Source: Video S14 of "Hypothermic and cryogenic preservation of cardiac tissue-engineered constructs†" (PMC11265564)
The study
The authors build cardiac constructs from human iPSC-derived cardiomyocytes (90%) and human fetal cardiac fibroblasts (10%) in a gelatin methacryloyl-collagen hydrogel, supported by a printed polycaprolactone fibre scaffold with hexagonal openings (side 400 µm). They store constructs cold (4 °C) or frozen for 3 days, rewarm them and compare them with time-matched unpreserved controls.

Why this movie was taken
It belongs to the calcium-handling comparison. The construct was loaded with the dye Cal-520 AM (green, brighter when intracellular calcium rises). It is a single-channel widefield view from a Leica Thunder microscope. The video list says D7+4 (culture days, storage excluded); the methods say D7+3. Recordings are described as 30 s long; the file has 900 frames, only about 280 distinct. No scale bar or clock.

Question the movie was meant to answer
Does the calcium signal change over time in this construct, and if so, where and with what timing across the field?

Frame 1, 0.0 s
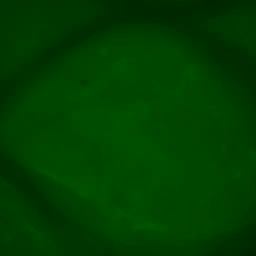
The cells here are human iPSC-derived cardiomyocytes, mixed about nine to one with fetal cardiac fibroblasts, and they fill one opening of the polycaprolactone scaffold. The fibres are probably the dark bands around it, with cell-laden gel continuing into the neighbouring openings. In cardiomyocytes generally, an action potential opens L-type calcium channels, and the entering calcium triggers further release from the sarcoplasmic reticulum through ryanodine receptors. Calcium then binds troponin to permit contraction, and SERCA and the sodium-calcium exchanger clear it. iPSC-derived cells often fire spontaneously, and gap junctions can carry each beat from cell to cell. Cal-520 therefore tests whether the cells cycle calcium, and whether they do so together, in what is probably the unpreserved control.

At this moment the cells give a low, fairly even Cal-520 signal across the opening, with no sharp front or strongly active patch. That would fit diastole, when cytosolic calcium is low, but one frame cannot separate rest from a weak or decaying transient. A few slightly brighter spots, and streaks along the lower margin, are probably cells or clusters with more dye or in better focus, some perhaps stretched along the fibre. Widefield blur through the thick gel merges most cells, so this dye signal reports on groups of cells, and its baseline gives no absolute calcium level.

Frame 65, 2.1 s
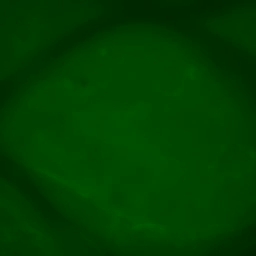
The cardiomyocytes fired one calcium transient, contracted, and have nearly recovered. Cal-520 stayed low until 0.8 s, was high across much of the opening by 1.1 s, then faded through 1.4 and 1.8 s to near baseline at 2.1 s. An upstroke of only about 0.1 to 0.2 s and a decline of about 1 s fit rapid calcium entry and release, followed by slower clearance, probably by SERCA and the sodium-calcium exchanger. The tissue shortens with it: clusters beside the lower-left fibre shift up and left by 1.1 s, are displaced most near 1.4 s and return by about 2.1 s.

The response is uneven: cells along the lower-left fibre, through the centre and in branching strands toward the upper right brighten most, while pockets above and to the right of centre stay dimmer, perhaps with fewer active or in-focus cells. This patterning argues against lamp flicker, though contraction could shift some cells into focus. Cells beyond the upper-right fibre have just begun to rise at 0.8 s, while the opening is still quiet. Activation then spreads within about 0.1 s, which suggests electrical coupling and perhaps a wave arriving from the neighbouring opening.

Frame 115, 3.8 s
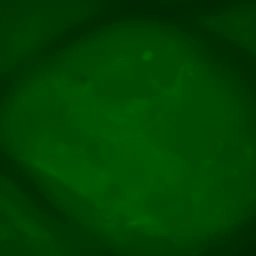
The cardiomyocytes fired a second calcium transient about 2.1 s after the first, so the construct is probably beating rhythmically at roughly 29 per minute, though two beats cannot establish regularity. Cal-520 stayed low through 2.7 s, was high across the opening by 3.0 s, remained near peak at 3.2 s and was still slightly raised at 3.8 s, again a fast release and slower clearance. At 2.9 s the cells beyond the upper-right fibre are already about half-way up while the opening has barely begun, so they lead by less than about 0.1 s for a second time.

The tissue also contracts: between 3.0 and 3.2 s, clusters near the lower-left fibre shift up and left, after the calcium rise, as expected if calcium activates the myofilaments. They have not fully returned by 3.8 s.

One small cell near the top, at the left, is bright from about 2.0 to 2.9 s, while the tissue is at rest and its neighbours are quiet, then dims as they fire. It probably has a calcium rhythm of its own. A brighter, round spot nearby appears only at about 3.8 s and may be a late-firing cell or one moved into focus.

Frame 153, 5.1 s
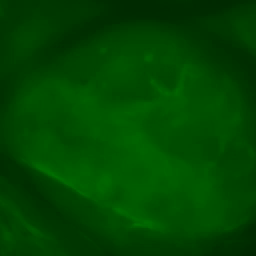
The cardiomyocytes finished their second calcium cycle, rested briefly and fired a third transient. Cal-520 fell from 3.8 s to near baseline by about 4.5 s, stayed low through 4.9 s, then rose across the opening by 5.1 s. The upstrokes are each about 2.1 s apart, which strengthens the case for regular beating near 28 to 29 per minute, probably set by spontaneously firing cells.

The tissue also relaxed: the cluster beside the lower-left fibre and the round spot near the top drifted back, mostly by 4.3 s, as calcium fell. This fits myofilaments releasing as calcium leaves troponin, with passive recoil of the gel.

At 5.0 s cells beyond the upper-right fibre are again about half-way up while the opening is still quiet; by 5.1 s the fibre-side strands, centre and forked strand have followed, so excitation probably reaches the opening from that side. The round spot switched on during the last transient, brightened to about 4.3 s and is already fading slowly at 5.1 s, a longer calcium event than its neighbours have. The small left-hand cell lights up again from about 4.5 s, with the tissue at rest.

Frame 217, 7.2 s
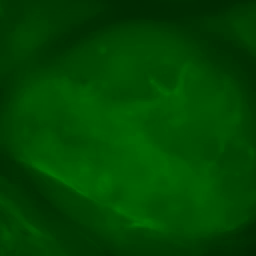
The cardiomyocytes completed their third calcium transient, rested, and fired a fourth. Cal-520 stayed high to 5.5 s, fell through 5.8 s to near baseline by 6.2 s, remained low to 6.9 s, then rose across the opening by 7.2 s, with the cells beyond the upper-right fibre ahead once more. Four upstrokes about 2.1 s apart make a regular rhythm near 28 per minute more convincing, and a similar rise in the same cells each time suggests that release and clearance are reproducible.

Contraction again lags calcium. Clusters beside the lower-left fibre move up and slightly left, away from the fibre, by 5.5 s. They are still displaced at 5.8 s, when calcium is already falling, and are almost back by 6.2 s, as expected if force persists until calcium leaves troponin and cross-bridges detach.

A cell at the upper tip of the forked strand stays bright to about 6.5 s, after its neighbours have cleared, as it also did at about 1.9 s. The round spot fades between 5.6 and 6.0 s. It stayed bright through contraction, rest and contraction again, so a calcium event of about 2 s in one cell explains it better than focus. The small left-hand cell fires again at 7.1 s.

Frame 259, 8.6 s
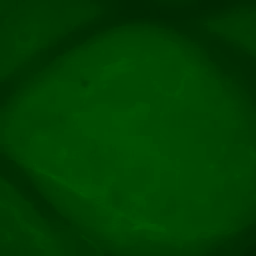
The cardiomyocytes cleared their fourth calcium transient and are now in diastole. Cal-520 stayed near peak to 7.5 s, began falling by 7.7 s, dropped clearly by 7.9 s and was close to baseline by 8.2 to 8.4 s. The upper part of the opening reaches half its fall first, about 0.6 s after the upstroke, while the centre and fibre-side cells take nearly 0.9 s. Calcium removal or the action potential may be shorter there, or the cell layer thinner. Most of the fall again takes under a second, probably through SERCA with help from the sodium-calcium exchanger.

Shortening follows the calcium rise once more: clusters beside the lower-left fibre shift upward by 7.5 s, stay displaced at 7.9 s while calcium is already low, and return by about 8.2 to 8.4 s, as cross-bridges release and the gel recoils.

The forked strand nearly vanishes by 8.6 s, and its tip does not outlast its neighbours this time. The faint spot near the top at 7.2 s is the small left-hand cell, not the round one; it fades by about 7.9 s. Its onsets at about 2.0, 4.5 and 7.1 s suggest a rhythm of about 2.6 s, slower than the tissue's.

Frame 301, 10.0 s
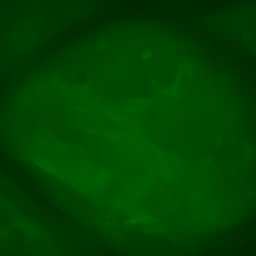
The cardiomyocytes fired a fifth calcium transient and are now part-way through clearing it, while the tissue is still contracted. Cal-520 stayed at its diastolic low to 9.3 s, rose across the opening by 9.4 s, peaked around 9.6 to 9.8 s and was falling by 10.0 s. Upstrokes at about 0.9, 2.9, 5.1, 7.2 and 9.4 s give a steady pace close to 28 per minute.

Shortening is clear by 9.6 s, when the fibre-side clusters have moved up, and a small dark spot on the opposite side is also displaced at 10.0 s, so force reaches much of the gel. Streaks beyond the lower-left fibre are sharpest early and weaken while the opening still brightens. Those cells start and peak slightly earlier, though contraction also pulls them out of focus. Cells beyond the upper-right fibre start earliest of all.

The round spot near the top reappears only at 10.0 s, after the tissue had already shifted. Focus alone therefore explains it less well; it may be a poorly coupled cell with its own slower calcium rhythm. The small left-hand cell fires separately at about 9.7 s, keeping its 2.6 s interval.

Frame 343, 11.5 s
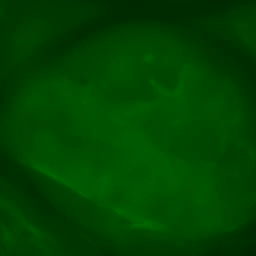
The cardiomyocytes cleared their fifth calcium transient, relaxed and fired a sixth. Cal-520 fell steeply from 10.0 to 10.5 s, approached baseline by about 10.7 to 11.0 s, stayed low at 11.2 s and was high across the opening by 11.5 s, again about 2 s after the previous upstroke. The small dark spot and the round spot slid back together, mostly by 10.5 s, as the myofilaments released and the gel recoiled.

At 11.5 s the tissue has barely moved, so calcium again leads shortening. Cells along the lower-left fibre now form a thin, sharp line, and streaks beyond it are crisp, as at 9.3 s. These cells are probably elongated along the fibre and blur once contraction pulls them away.

The round spot stayed bright through diastole, even after recoil, then dimmed slightly as its neighbours fired. Its onsets at 3.8 and 10.0 s favour a separate, slower calcium rhythm, perhaps in a poorly coupled cardiomyocyte or a fibroblast.

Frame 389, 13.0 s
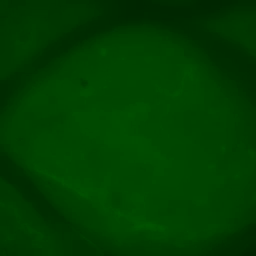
The cardiomyocytes finished their sixth calcium transient and are back in diastole. Cal-520 peaked around 11.7 to 12.0 s, fell through 12.2 and 12.5 s and was close to baseline by 12.7 to 13.0 s, so clearance again took about a second. The upper part of the opening is already dim at 12.2 s, while the centre and fibre-side cells stay raised until about 12.5 s, as in the fourth beat.

Fibre-side clusters shift upward by 11.7 s, stay displaced at 12.2 s as calcium falls, and return by about 12.5 to 12.7 s, as myofilaments release.

The round spot follows the contraction at 11.7 s, then fades to near nothing by about 12.3 s while the tissue is still displaced, which further favours a slow, independent calcium rhythm over focus. The small left-hand cell lights up from about 12.4 s. With onsets near 2.0, 4.5, 7.1, 9.7 and 12.4 s, it keeps an interval close to 2.6 s, whatever the phase of the tissue's beat. It is probably a second poorly coupled cell with its own pacemaking or store-release rhythm.

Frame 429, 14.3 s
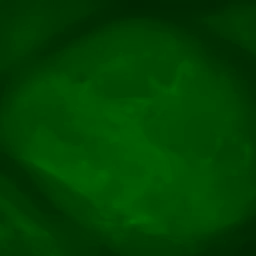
The cardiomyocytes fired a seventh calcium transient and are part-way through clearing it, with the tissue still contracted. Cal-520 stayed at its diastolic low to 13.4 s, was high across the opening by 13.7 s, peaked around 13.9 to 14.1 s and was falling by 14.3 s. Seven upstrokes about 2.12 s apart put the rhythm near 28 per minute, with no visible rundown of release.

Shortening again follows calcium: fibre-side clusters are part-way displaced at 13.7 s, fully so by 13.9 s, and remain so at 14.3 s. The fibre-side clusters, the dark spot and small bright cells near the right margin all shift up and left rather than converging on the centre. The upper-left scaffold fibre bows the same way, out of this opening, while the upper-right fibre hardly moves. Tissue beyond this opening is therefore probably pulling on the fibre. The fibre-side clusters move further than the upper tissue, so the opening also shortens along that line, by roughly 2%.

The left-hand cell had largely faded by 13.3 s, before this beat and with the tissue at rest, as expected of a brief, independent calcium event. The cell at the fork's tip brightens at about 13.3 s, also before its neighbours.

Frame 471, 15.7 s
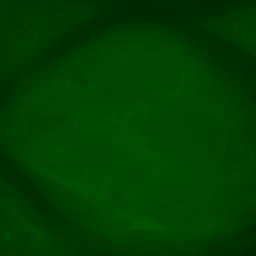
The cardiomyocytes cleared their seventh calcium transient, rested, and have just begun an eighth. Cal-520 fell steeply from 14.3 to 14.8 s, was near baseline by 15.0 s and stayed low to 15.6 s. At 15.7 s release is caught partway, and the cells are not level: those beyond the upper-right fibre are about two-thirds of the way up, those beyond the lower-left fibre about a third, and the centre and fibre-side cells only about a tenth. This order fits excitation that starts in, or arrives through, the tissue beyond the upper-right fibre and reaches the middle of the opening last, within about 0.1 s, probably through gap junctions. A slower local rise in the dense centre could exaggerate the delay.

The dark spot slid back by about 14.8 s and has not moved again by 15.7 s, as expected if calcium must bind troponin before the myofilaments shorten.

The left-hand cell lit up at about 14.8 s, with the tissue already back at rest, and stays on until about 15.7 s. Its interval of about 2.5 s holds, while its delay after the tissue's upstroke has changed, so refocusing on relaxation does not explain it.

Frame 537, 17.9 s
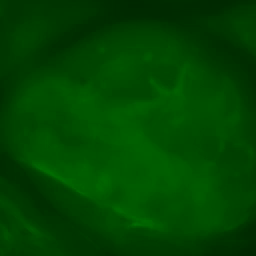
The cardiomyocytes completed their eighth calcium transient, rested and fired a ninth, so the slight rise at 15.7 s was a true upstroke. Cal-520 was high across the opening at 16.1 s, falling at 16.5 s, near baseline by 16.8 s, low through 17.6 s and high again at 17.9 s. The pace remains near 28 per minute. Fibre-side clusters sit higher at 16.1 s than at 17.9 s, when the new contraction has barely begun.

The round spot near the top was absent at 16.1 s, appeared by 16.4 s, stayed bright through recoil and diastole, then dimmed by 17.9 s. Onsets near 3.8, 10.0 and 16.3 s are about three beats apart, each during a declining transient. This supports a slow calcium oscillation, possibly one entrained by every third beat, though three events cannot exclude coincidence.

The left-hand cell fires again at about 17.4 s, in diastole, and persists while its neighbours are bright at 17.9 s. Its events still come about 2.6 s apart, each lasting about 1 s, so it drifts in and out of step with the tissue, as expected of an uncoupled or very weakly coupled cell.

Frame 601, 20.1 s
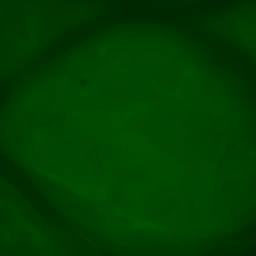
The cardiomyocytes completed their ninth calcium transient, rested and have begun a tenth. Cal-520 was strongest around 18.3 s, still raised at 18.6 s, near baseline by 19.0 s and low through 19.7 s. At 20.1 s, about 2.2 s after the last upstroke, the cells beyond the upper-right fibre are already about two-thirds of the way up, while the centre and the lower-left fibre side have only just stirred. The leading side is the same as in earlier beats, so activation probably enters the opening from there each time.

Fibre-side clusters and the dark spot shift up and left by 18.3 s, stay displaced at 18.6 s, and are almost back by 19.0 s, so the myofilaments again shorten after calcium rises and release as it is cleared.

The round spot near the top fades by 18.5 s, still consistent with a slow oscillation. The left-hand cell is dark through this diastole and fires at about 20.0 s, 2.6 s after its last event. The cell at the fork's tip stays bright from about 18.7 to 19.6 s, after its neighbours have cleared. It outlasts only some beats, so it may be a third cell with its own calcium timing.

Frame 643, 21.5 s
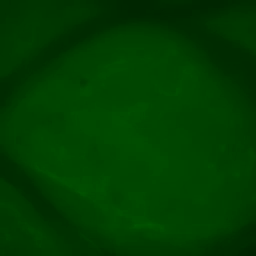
The cardiomyocytes fired and cleared their tenth calcium transient, so the slight rise at 20.1 s was a true upstroke. Cal-520 was high across the opening by 20.3 s, stayed near peak to 20.6 s, fell through 20.8 and 21.0 s and was near baseline by 21.3 to 21.5 s. Nine intervals average about 2.15 s, but the last, near 2.3 s, is the longest so far, and the recent ones tend to exceed the first few at 2.1 s. The pacemaker may be slowing slightly, while rise and clearance stay similar.

Shortening again lags calcium: fibre-side clusters are shifting upward at 20.3 s, are highest by 20.6 s and stay displaced at 20.8 s. The dark spot is still displaced at 21.0 s and back by 21.5 s, so relaxation finishes as calcium reaches its low. At 21.0 s the centre remains raised while the upper part is dimmer, as at 12.2 s, from slower clearance or simply denser tissue.

The left-hand cell is still bright at 20.3 s and gone by about 20.8 s, after another event of about 0.8 s. Since its events also begin and end with the tissue at rest, contraction carrying it out of focus is a poor explanation. The round spot stays absent, still compatible with its slow rhythm.

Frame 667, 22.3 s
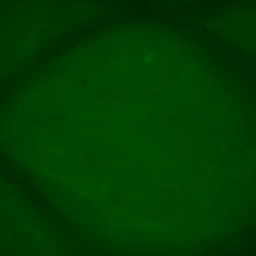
The cardiomyocytes stay in diastole, while one cell near the top of the opening fires on its own. Cal-520 sits at its low across the field from 21.5 to 22.3 s, with perhaps a slight further decline early on, as expected while SERCA and the sodium-calcium exchanger hold cytosolic calcium down. The eleventh upstroke is due at about this time but is not yet visible.

The round spot is absent at 22.2 s and bright at 22.3 s, while the dark spot nearby stays still. Neither contraction nor dimming neighbours explains that, so a rapid calcium release in a poorly coupled cell is now the best reading.

Its onsets at about 3.8, 10.0, 16.3 and 22.3 s are roughly 6 s apart. This one comes in late diastole rather than during a declining transient, so my suggestion of entrainment by every third beat looks weaker; an independent slow oscillator fits better. Whether it is a cardiomyocyte or a fibroblast cannot be told here.

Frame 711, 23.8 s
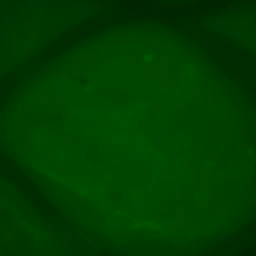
The cardiomyocytes fired an eleventh calcium transient and have almost cleared it. Cal-520 was high across the opening by 22.5 s, peaked around 22.8 s, fell through 23.0 and 23.3 s and was near baseline by 23.5 to 23.8 s. The upstroke came about 2.2 s after the last, in line with the slower recent intervals, so the independently firing cell did not visibly advance the tissue's beat, as expected if it is poorly coupled.

That cell, the round spot, stays bright throughout the beat. It shifts up and slightly left with contraction by 22.8 s and slides back by 23.8 s, so the gel carries it passively while its calcium remains raised. Contraction does not hide it here, which further weakens the focus explanation, and its long signal differs from its neighbours' one-second clearance. The left-hand cell fires more weakly from about 22.7 s, again at its own interval.

The upper part again dims first, clearly by 23.3 s, while central and fibre-side cells stay raised. Recurrence makes this a stable feature of the tissue, though faster clearance and thinner cell layers remain alternatives. By 23.8 s the landmarks settle slightly up from their earlier resting place. The scaffold fibre at the upper left shows the same small shift, so the construct has probably crept rather than failed to relax.

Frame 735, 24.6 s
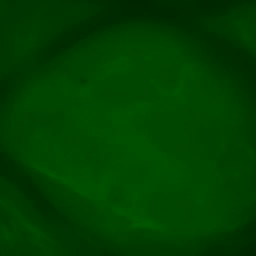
The cardiomyocytes rested through a full diastole and have begun a twelfth calcium transient. Cal-520 stayed at its low to 24.4 s and is rising at 24.6 s, about 2.25 s after the last upstroke. The rise is caught partway: cells beyond the upper-right fibre are about four-fifths of the way up, those beyond the lower-left fibre about half, the patch near the top about two-fifths, and the fibre-side line and centre only about a fifth. Excitation thus spans neighbouring openings through continuous tissue and reaches this one within about 0.1 s, probably from the upper-right side. Contraction has barely begun. The landmarks rest where they were at 23.8 s, so relaxation was essentially complete by then.

The round cell near the top fades gradually from about 23.7 to 24.7 s, with the tissue still and its neighbours quiet for most of that time. Its four events each last just under 2 s and recur about every 6 s, consistent with slow release and reuptake in a poorly coupled cell.

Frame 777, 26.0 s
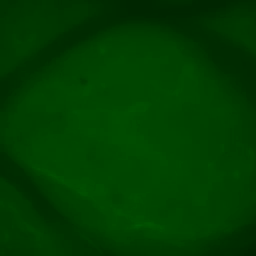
The cardiomyocytes completed their twelfth calcium transient and are back near diastole. Cal-520 was high by 24.8 s and stayed so to 25.0 s, fell clearly by 25.3 s and was close to baseline by 26.0 s. Release and clearance keep their earlier speed, so the cells still show no clear sign of calcium-store rundown. The upper part dims first again, while central and fibre-side cells stay raised at 25.5 s.

The myofilaments had begun shortening by 24.8 s, when the brightest fibre-side cells had moved up. Displacement is greatest around 25.0 to 25.3 s, as calcium already falls, and recoil runs from 25.5 s to about 26.0 s. Force thus outlasts peak calcium, as expected while cross-bridges detach.

The left-hand cell near the top brightens at about 25.3 s, slides down with the recoil and stays bright. This comes 2.6 s after its last event, so it keeps its own regular interval and is distinct from the round cell, which stays dark.

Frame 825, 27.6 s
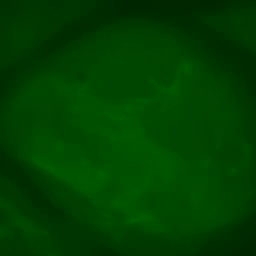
The cardiomyocytes fired a thirteenth calcium transient and are part-way through clearing it, with the tissue still contracted. Cal-520 settled to its diastolic low by 26.5 s, rose across the opening by 26.8 s, stayed near peak to 27.3 s and was falling by 27.6 s. Twelve intervals average about 2.16 s, nearly 28 per minute. The first six average 2.12 s and the last six about 2.2 s, so the pacemaker has slowed slightly.

Fibre-side clusters shift upward between 26.8 and 27.1 s, after the calcium rise. The dark spot remains displaced up and left at 27.6 s, so the myofilaments still hold force as calcium falls. The upper part is again dimmer than the centre. A small cell near the right margin switched on at about 26.2 s, in diastole, and is still bright through this beat, so its calcium stays raised far longer than its neighbours'. The fork's tip also brightens strongly at about 27.5 s.

The left-hand cell near the top faded by about 26.4 s, before this beat and with the tissue at rest, after an event of about a second.

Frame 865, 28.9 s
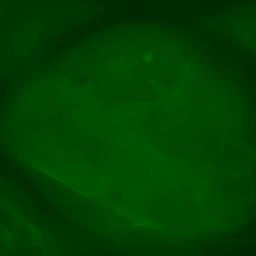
The cardiomyocytes cleared their thirteenth calcium transient, relaxed and are firing a fourteenth. Cal-520 fell steeply from 27.6 to 27.8 s, neared baseline by about 28.3 s, stayed low to 28.8 s and is partway up at 28.9 s, again furthest beyond the upper-right fibre. Thirteen intervals average about 2.17 s, with the recent ones near 2.2 s, so calcium stores still refill on each cycle while pacemaking has slowed a little. The dark spot recoiled by about 28.3 s and is still at rest at 28.9 s, so calcium release again precedes visible shortening.

The round cell near the top switches on at about 28.7 s, while its neighbours are quiet and the tissue is still. Its five onsets are 6.0 to 6.4 s apart, supporting a slow rhythm of its own; loose coupling to every third beat remains possible. The left-hand cell fires from about 28.0 to 28.9 s, so both show at 28.7 s and are two separate cells. The left-hand cell's fading at 28.9 s ends a usual event of about 1 s, its interval still close to 2.6 s. The cell near the right margin remains bright, fading slowly.

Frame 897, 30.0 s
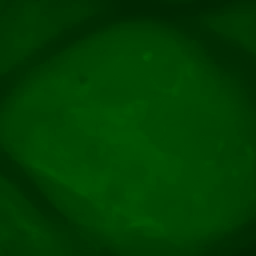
The cardiomyocytes completed their fourteenth calcium transient and are almost back in diastole as the recording ends. Cal-520 was only partway up at 28.9 s, was high by 29.1 s, held to about 29.6 s, then fell steeply by 29.8 s. At 30.0 s the centre and fibre-side cells remain slightly raised above the dimmer upper part, as in earlier beats. Fibre-side clusters move up by 29.3 s, and the dark spot is not fully back at 30.0 s, so force again outlasts peak calcium.

The round cell rides this contraction and is still visible at 30.0 s, though dimmer, as its neighbours clear their calcium. Its longer signal again fits slow, weakly coupled calcium handling.

Over 30 s, the tissue cycled calcium every 2.17 s on average, slowing from about 2.12 to 2.21 s. Its relative rise fell only from about 20 to 19% of baseline, so there is little rundown. The tissue beyond the upper-right fibre rose first in every beat and the centre of the opening last, within about 0.1 s. That makes electrical coupling likely and suggests activation from that side, but the pacemaker site itself probably lies out of view.

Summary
This construct, probably the unpreserved control, works as a spontaneously beating cardiac tissue. In cardiomyocytes generally, an action potential admits calcium and triggers store release (shown in hiPSC-derived cells, PMC3069979); troponin binding then permits shortening, and SERCA and the sodium-calcium exchanger clear the calcium. Here Cal-520 reports fourteen transients, with upstrokes from about 0.9 to 29.0 s and a mean interval of 2.17 s (nearly 28 per minute). The intervals lengthen from about 2.12 s in the first half to 2.21 s in the second, a delay of about half a second in total, so the beat slows slightly. Baseline and peaks both sink slowly, probably from bleaching, since the dark fibres dim too; the relative rise changes only from about 20 to 19%. Each upstroke takes one or two distinct frames, and clearance takes about a second. Shortening lags calcium by about 0.15 s, peaks about 0.5 s after the upstroke and recoils as calcium falls (for example 9.4 to 10.7 s). Near-synchronous firing suggests gap-junction coupling. A few single cells keep other rhythms.

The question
Largely answered. The calcium signal clearly changes over time: the cells cycle calcium rhythmically, as the frames from 0.8 to 2.1 s first show and all fourteen beats confirm. Transients span the opening and tissue beyond the fibres, and look strongest along the lower-left fibre, in the centre and in the forked strand. In all fourteen beats the tissue beyond the upper-right fibre rises first, that beyond the lower-left fibre about 0.03 s later and the centre of the opening about 0.07 s later (caught partway at 2.9, 15.7, 20.1 and 24.6 s). These delays come from pooled beats and are shorter than one distinct frame; slower local rise may add to them, so no speed is given and the pacemaker site is unknown. The upper region falls to half first, about 0.63 s after the upstroke against 0.86 s in the centre. One unlabelled movie cannot show any effect of storage.

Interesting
1. Single cells fire out of step with the tissue. The round cell near the top lights up near 3.8, 10.0, 16.3, 22.3 and 28.7 s, for just under 2 s each time. A smaller cell to its left fires about every 2.6 s, for about 1 s, throughout the movie. The fork's tip outlasts roughly every second beat, and a cell at the right margin stays bright from 26.2 to about 29.5 s. They could be poorly coupled cardiomyocytes or fibroblasts. I am confident that the first two are independent, but not of any cell's identity. Longer, faster confocal recording, then cTnT, vimentin and connexin-43 staining of the same cells, would test this.

2. The upper region loses signal before the centre and fibre side, and the tissue beyond the upper-right fibre, which fires first, falls even sooner. Clearance or action potentials may be shorter there, or the cell layer thinner. The pattern is consistent, its cause uncertain. Normalised decay times at several depths, with voltage dye and SERCA inhibition, would separate these.

3. Landmarks across the opening move up and left together rather than converging, and the upper-left fibre bows outward with each beat while the upper-right fibre hardly moves. Tissue in the next opening is probably pulling on the scaffold. Fibre-side clusters move further than the upper tissue, so the opening also shortens, by roughly 2% along that line. The shift is clear, its cause a guess. Displacement mapping across several openings, before and after cutting one fibre, and with a myosin inhibitor would test it.

